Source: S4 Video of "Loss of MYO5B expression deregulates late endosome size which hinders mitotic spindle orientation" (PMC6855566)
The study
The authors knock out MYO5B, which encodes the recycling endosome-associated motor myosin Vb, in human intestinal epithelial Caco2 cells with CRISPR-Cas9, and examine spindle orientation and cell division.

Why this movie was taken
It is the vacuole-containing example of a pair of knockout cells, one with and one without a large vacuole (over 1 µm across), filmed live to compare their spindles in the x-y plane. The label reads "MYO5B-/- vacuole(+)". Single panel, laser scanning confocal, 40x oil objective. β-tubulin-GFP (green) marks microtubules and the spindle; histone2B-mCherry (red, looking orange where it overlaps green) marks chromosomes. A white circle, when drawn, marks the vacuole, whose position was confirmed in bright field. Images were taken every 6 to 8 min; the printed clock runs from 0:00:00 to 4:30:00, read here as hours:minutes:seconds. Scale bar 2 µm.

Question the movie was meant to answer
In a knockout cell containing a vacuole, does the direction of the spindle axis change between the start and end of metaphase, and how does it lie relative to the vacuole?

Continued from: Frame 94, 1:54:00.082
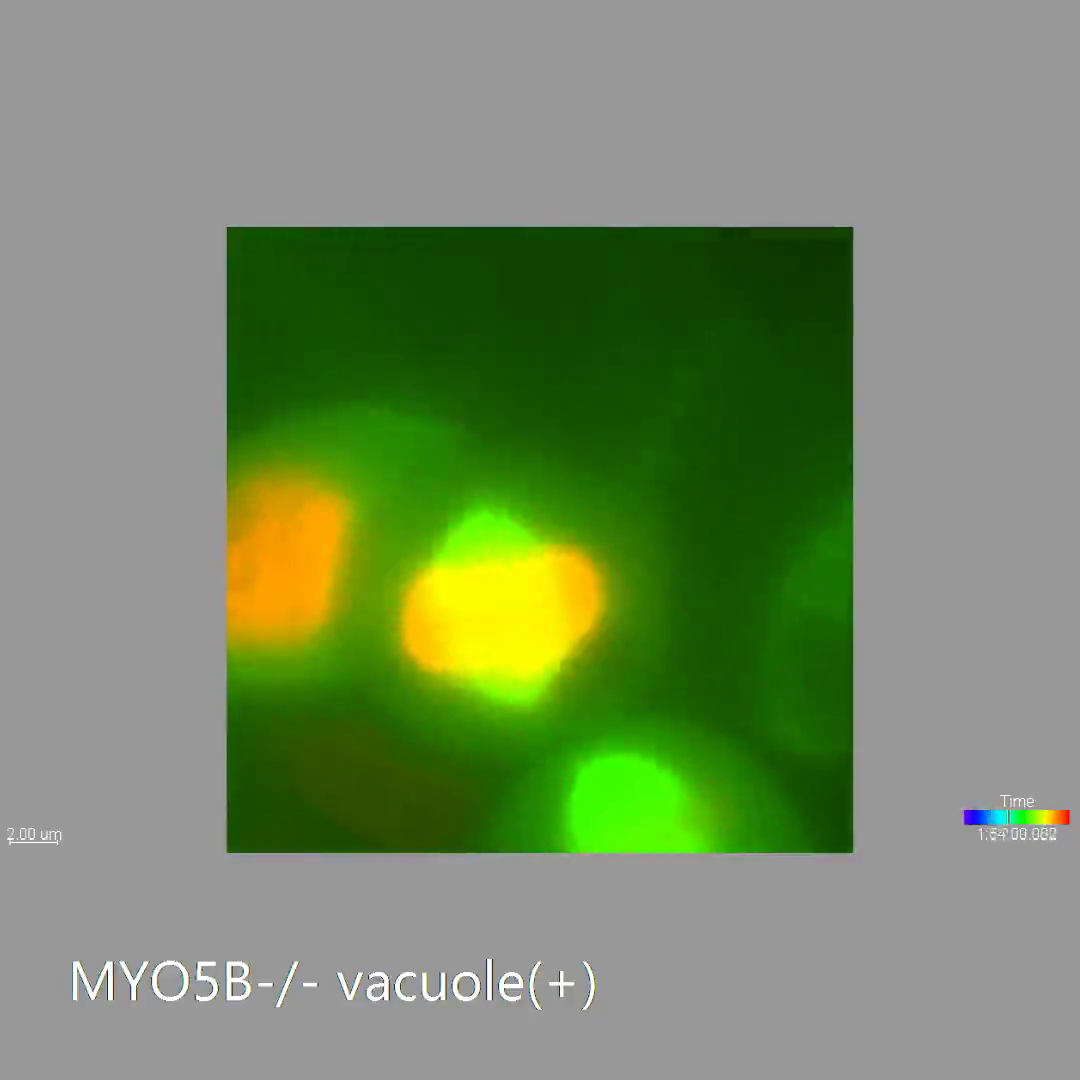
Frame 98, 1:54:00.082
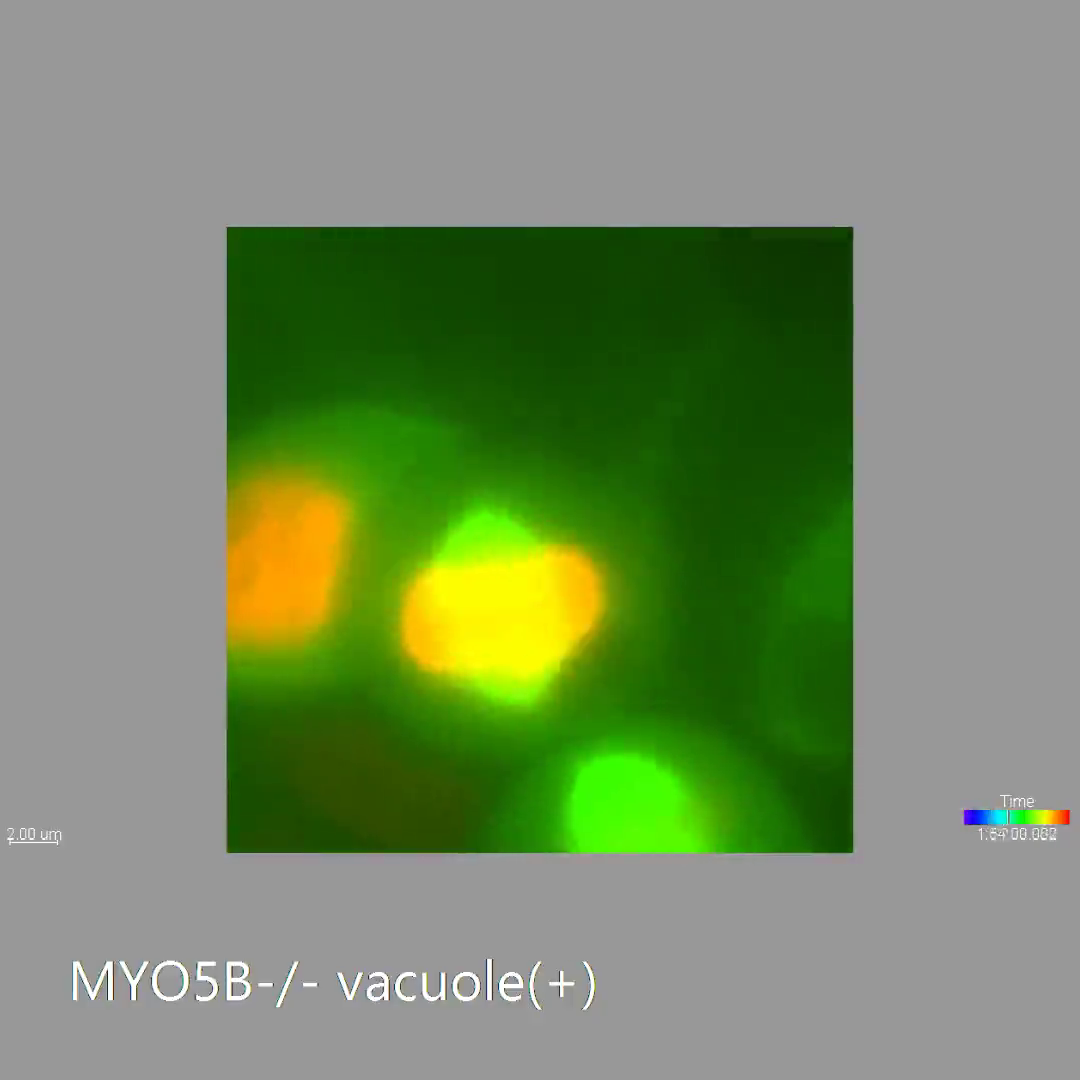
The vacuole-containing cell shows no new biology here: the clock stays at 1:54:00 and the spindle, chromosome plate and neighbouring cells are identical, so this is the same time point held on screen. The stillness therefore cannot be read as the spindle settling on an axis or as a metaphase arrest.

The cell still has a single, undivided histone2B mass between two tubulin-rich poles, so sister chromatids have not visibly separated. Whether the short, thick plate reflects tilt, loosening or the very start of anaphase has to wait for the next time point: two parting chromatin masses would support anaphase, while a return to a narrow plate would favour tilt. The vacuole is not circled, so its relation to the present axis also remains open.

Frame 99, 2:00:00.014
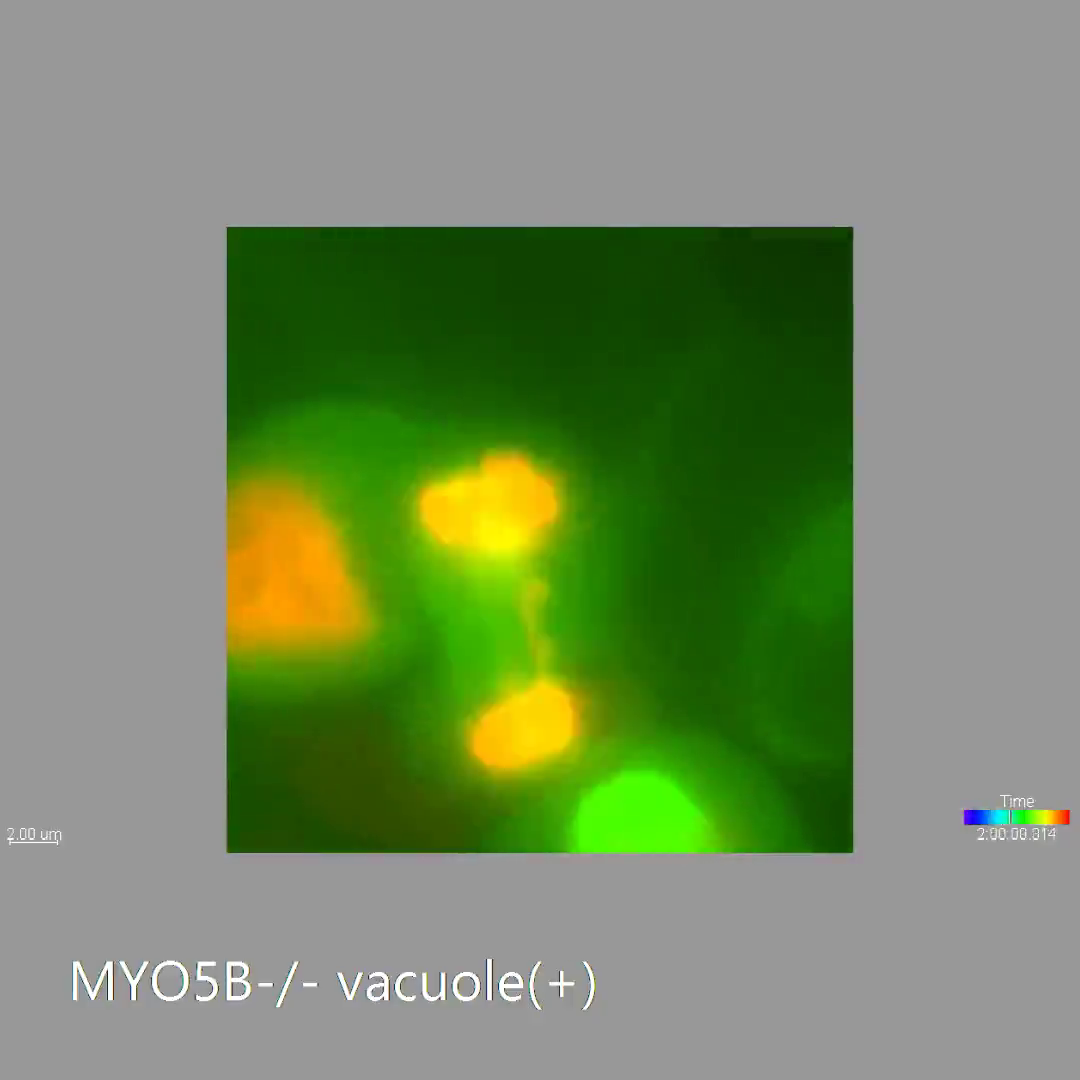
The cell has separated its sister chromatids and is in late anaphase, perhaps early telophase. The single histone2B mass at 1:54 is now two compact masses about 9 µm apart, so separation averaged at least 1.5 µm per minute. Separase has presumably cut cohesin; shortening kinetochore fibres and spindle elongation probably both contribute. This fits the thick plate at 1:54 being close to anaphase onset, though tilt remains possible.

The masses part within a few degrees of the 1:54 pole axis, so division fixes the direction reached after the swing back, a net turn of roughly 40° from 1:18. The bright polar tubulin is gone and a dimmer band spans the gap, probably midzone microtubules. No furrow is clear.

A thin, beaded histone2B strand joins the masses: a chromatin bridge or lagging chromosomes, perhaps from tangled sisters or faulty attachment. Caco2 cells are already aneuploid, so it cannot be pinned on myosin Vb loss. The unequal masses may reflect focus. The vacuole remains uncircled.

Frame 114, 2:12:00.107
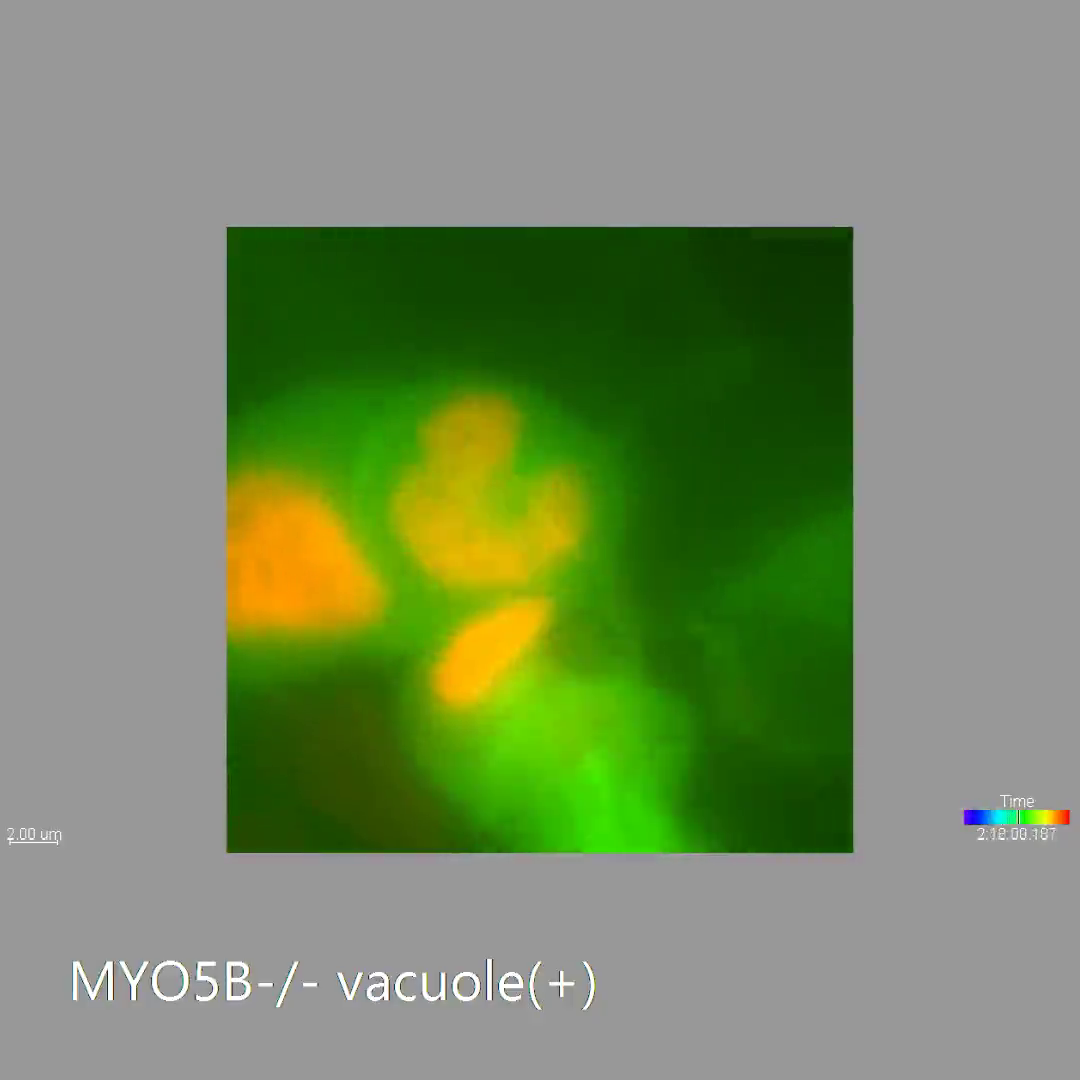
The two daughters pass through telophase and rebuild interphase nuclei by 2:18, but not alike. One histone2B mass swells into a large, dimmer, smooth-edged nucleus, fitting chromatin decondensation and nuclear import after envelope reassembly. Its sister stays bright, compact and elongated; it may be decondensing later, or be a flattened nucleus seen edge-on. By 2:06 tubulin dips between the two daughters, probably where the furrow is dividing the cytoplasm, but no midbody is resolved.

A round, tubulin-poor compartment about 3 µm across is again visible beside the compact daughter from 2:06. It matches the earlier vacuole in size, so it is probably that vacuole, although uncircled. Since 1:00 it has shifted around the cell's centre in the same sense as the spindle's net turn, so rotation of the whole cell may have carried both. It lies outside the deep notch in the larger nucleus, which more likely comes from chromosomes enclosed before they coalesced fully.

The chromatin masses return toward each other, from about 9 to 7.5 µm by 2:06 and 6 µm by 2:12, probably as the elongated spindle disassembles. The histone strand is no longer seen by 2:06, leaving a small nub on the compact mass, so it may have retracted, broken, thinned or left focus. The daughters' axis shifts little, about 10° or less, so the division direction largely persists.

The lower neighbour's bright tubulin mass disperses last, perhaps through spindle disassembly or respreading.

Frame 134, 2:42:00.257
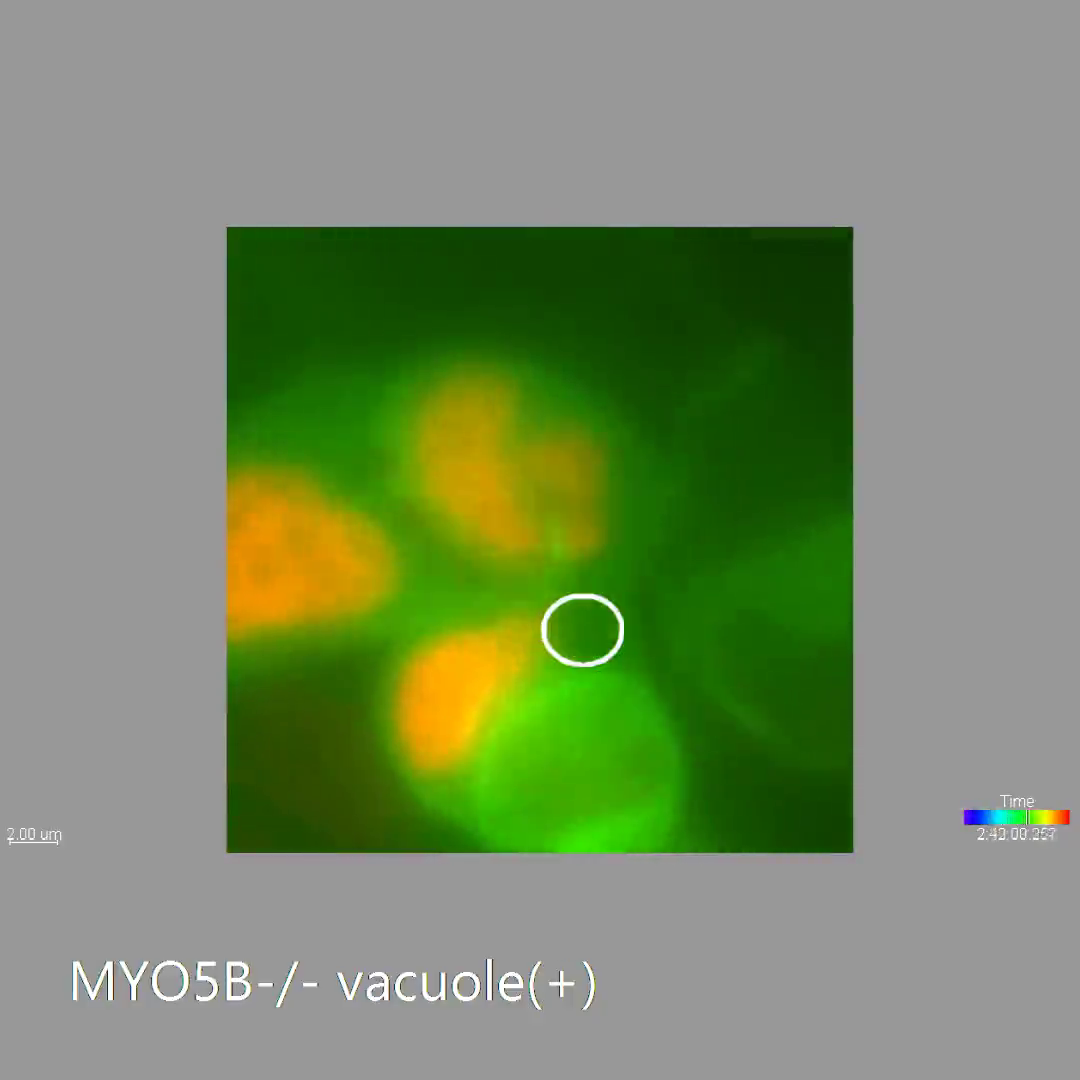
Both daughters are returning to interphase, and the vacuole has outlasted the division. The circle returns partway through the interval around a tubulin-poor compartment, again about 3 µm across, touching the tip of the compact daughter's nucleus. That daughter probably inherited it, but no membrane is resolved to prove this. The vacuole now lies beside the line joining the daughters, not on it; its place during metaphase cannot be read back from here.

The compact nucleus broadens steadily but stays brighter than its sister, supporting slower decondensation, though a change of tilt could contribute. In the larger nucleus, a dim second lobe fills the notch, leaving a narrow cleft with a small tubulin focus, perhaps centrosomal. Because the circled vacuole sits outside the notch, it is unlikely to be what indents this nucleus.

The nuclei move from about 6 to 9 µm apart, probably by respreading. The lower tubulin-rich neighbour becomes a rounded body against the compact nucleus, which curves around it, suggesting crowding; its cell-cycle stage remains unclear.

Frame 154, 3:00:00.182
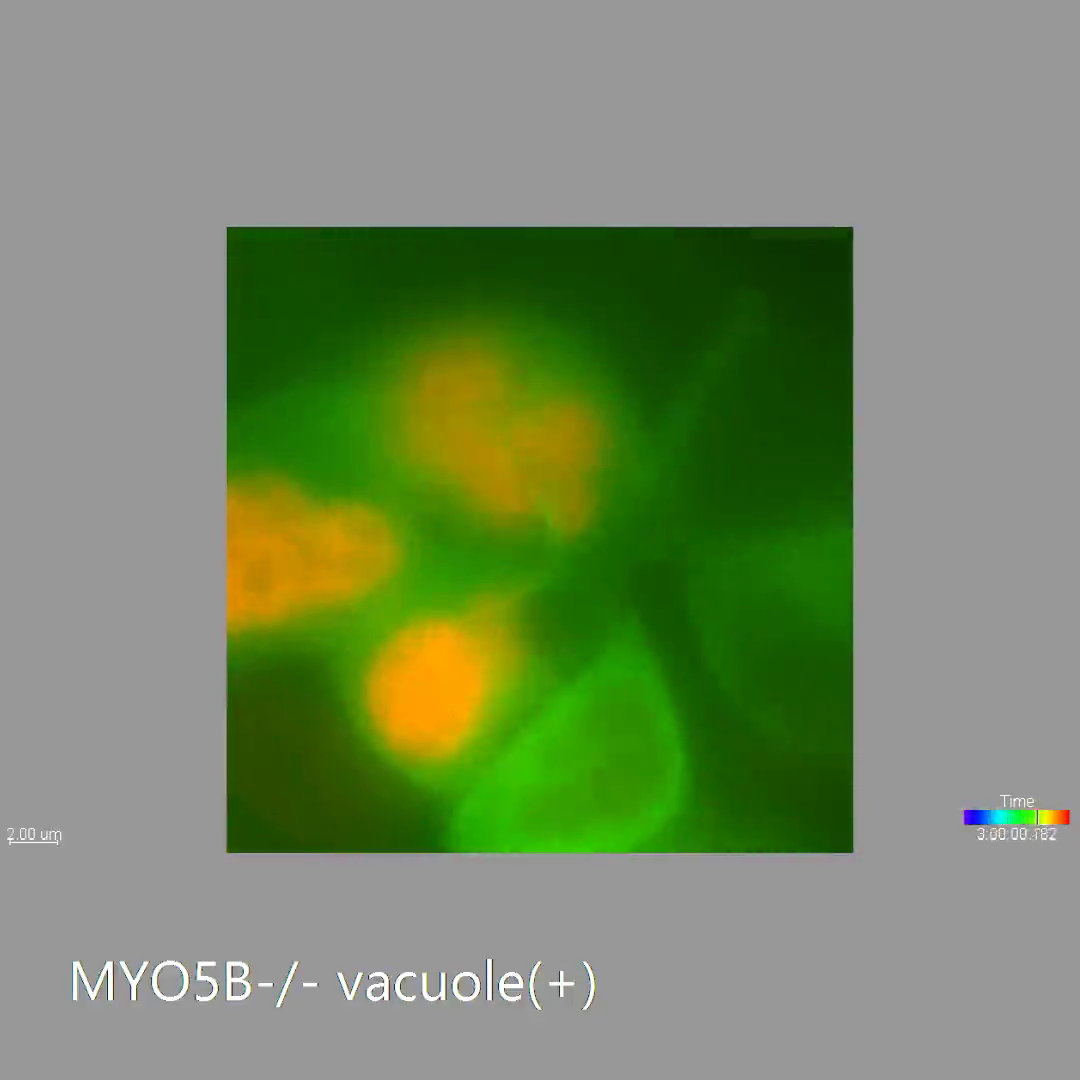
The daughters are settling further into interphase, and they may still be joined. By 3:06 a thin tubulin thread curves from the focus in the larger nucleus's cleft toward the tapered end of the compact nucleus. This could be the microtubule-filled intercellular bridge left by cytokinesis, which would make the cleft focus part of the bridge rather than centrosomal; no midbody or abscission is resolved.

The lower neighbour respreads, turning from rounded to angular mainly between about 2:48 and 2:54. Its tubulin now surrounds a dimmer oval, probably a barely labelled nucleus, so it may have just left mitosis. As it retracts, the compact nucleus loses its curved face and rounds up, supporting the crowding explanation. That nucleus stays brighter, while its sister dims and its lobes even out, through further decondensation or slight defocus.

The vacuole probably persists beside the compact nucleus's tip. From about 2:54 a round, tubulin-poor compartment about 3 µm across stands out where it was circled, separate from the darker gap between the cells. With no spindle left, this interval adds nothing about metaphase orientation.

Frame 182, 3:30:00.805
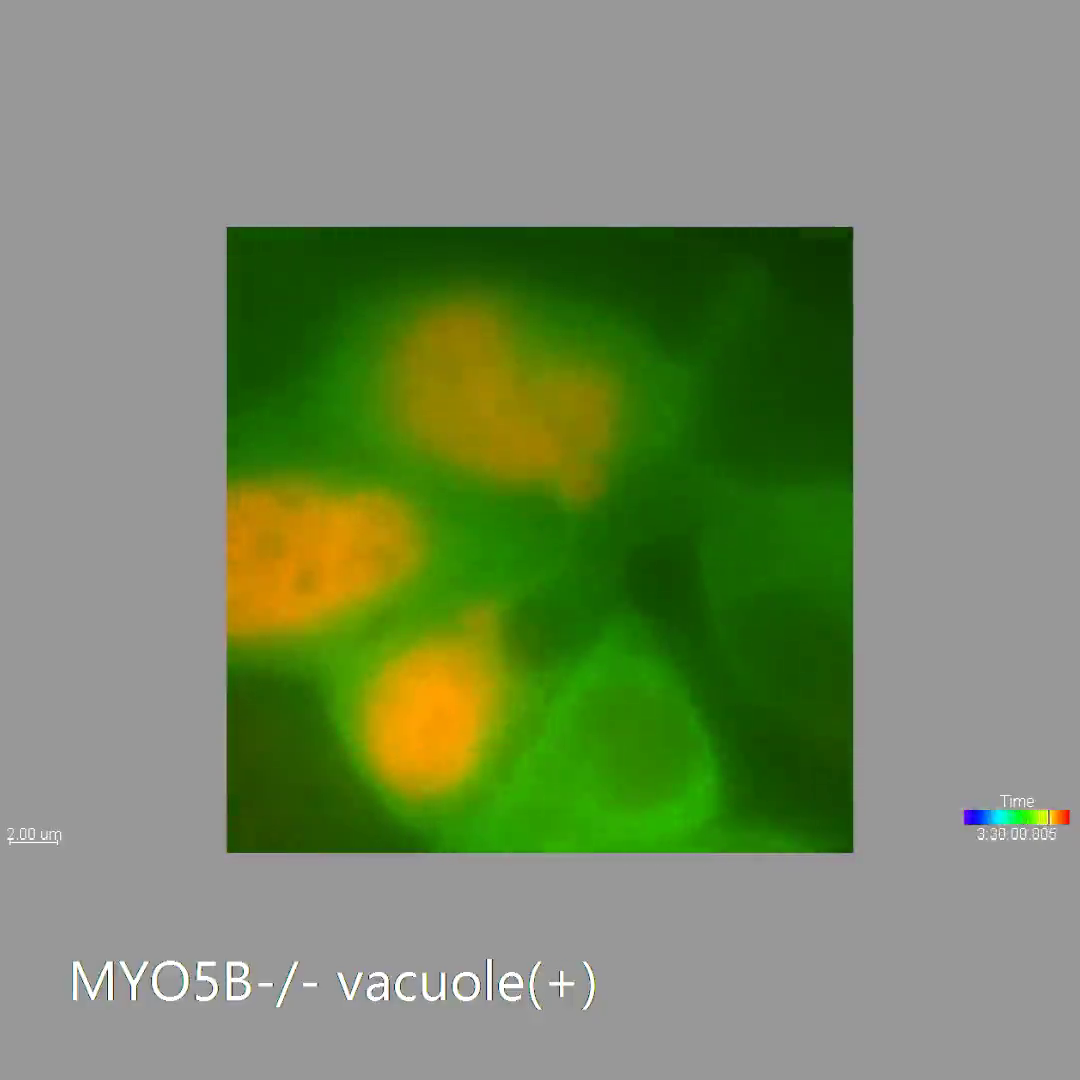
The daughters draw apart as interphase cells, probably still tethered. Their nuclei separate slowly, from about 10 to 13 µm, most likely by respreading and migration. A fine tubulin thread arcs between them clearly at 3:24 and 3:30 and more faintly at 3:36. Its persistence favours an intercellular bridge, although its arc also follows the edge of the neighbouring cytoplasm. Fading could mean microtubule loss, abscission or a move out of focus.

The larger nucleus closes most of its cleft, leaving a small histone2B nub, while the compact nucleus keeps a tapered tip, and both point toward the thread. A very faint histone2B signal also follows the thread between them at 3:24–3:36, more than other tubulin edges of similar contrast show. The anaphase strand may therefore survive as a stretched chromatin bridge; the signal is near the limit of detection. In other cells, most chromatin bridges do not break in anaphase [PMC4718638], and persistent ones trapped in the cleavage plane can delay cytokinesis [PMC10131833].

The round, tubulin-poor compartment about 3 µm across remains beside the compact nucleus's tip, so the vacuole probably persists there. The lower neighbour spreads, its tubulin dims and its barely labelled nucleus becomes distinct, supporting return to interphase.

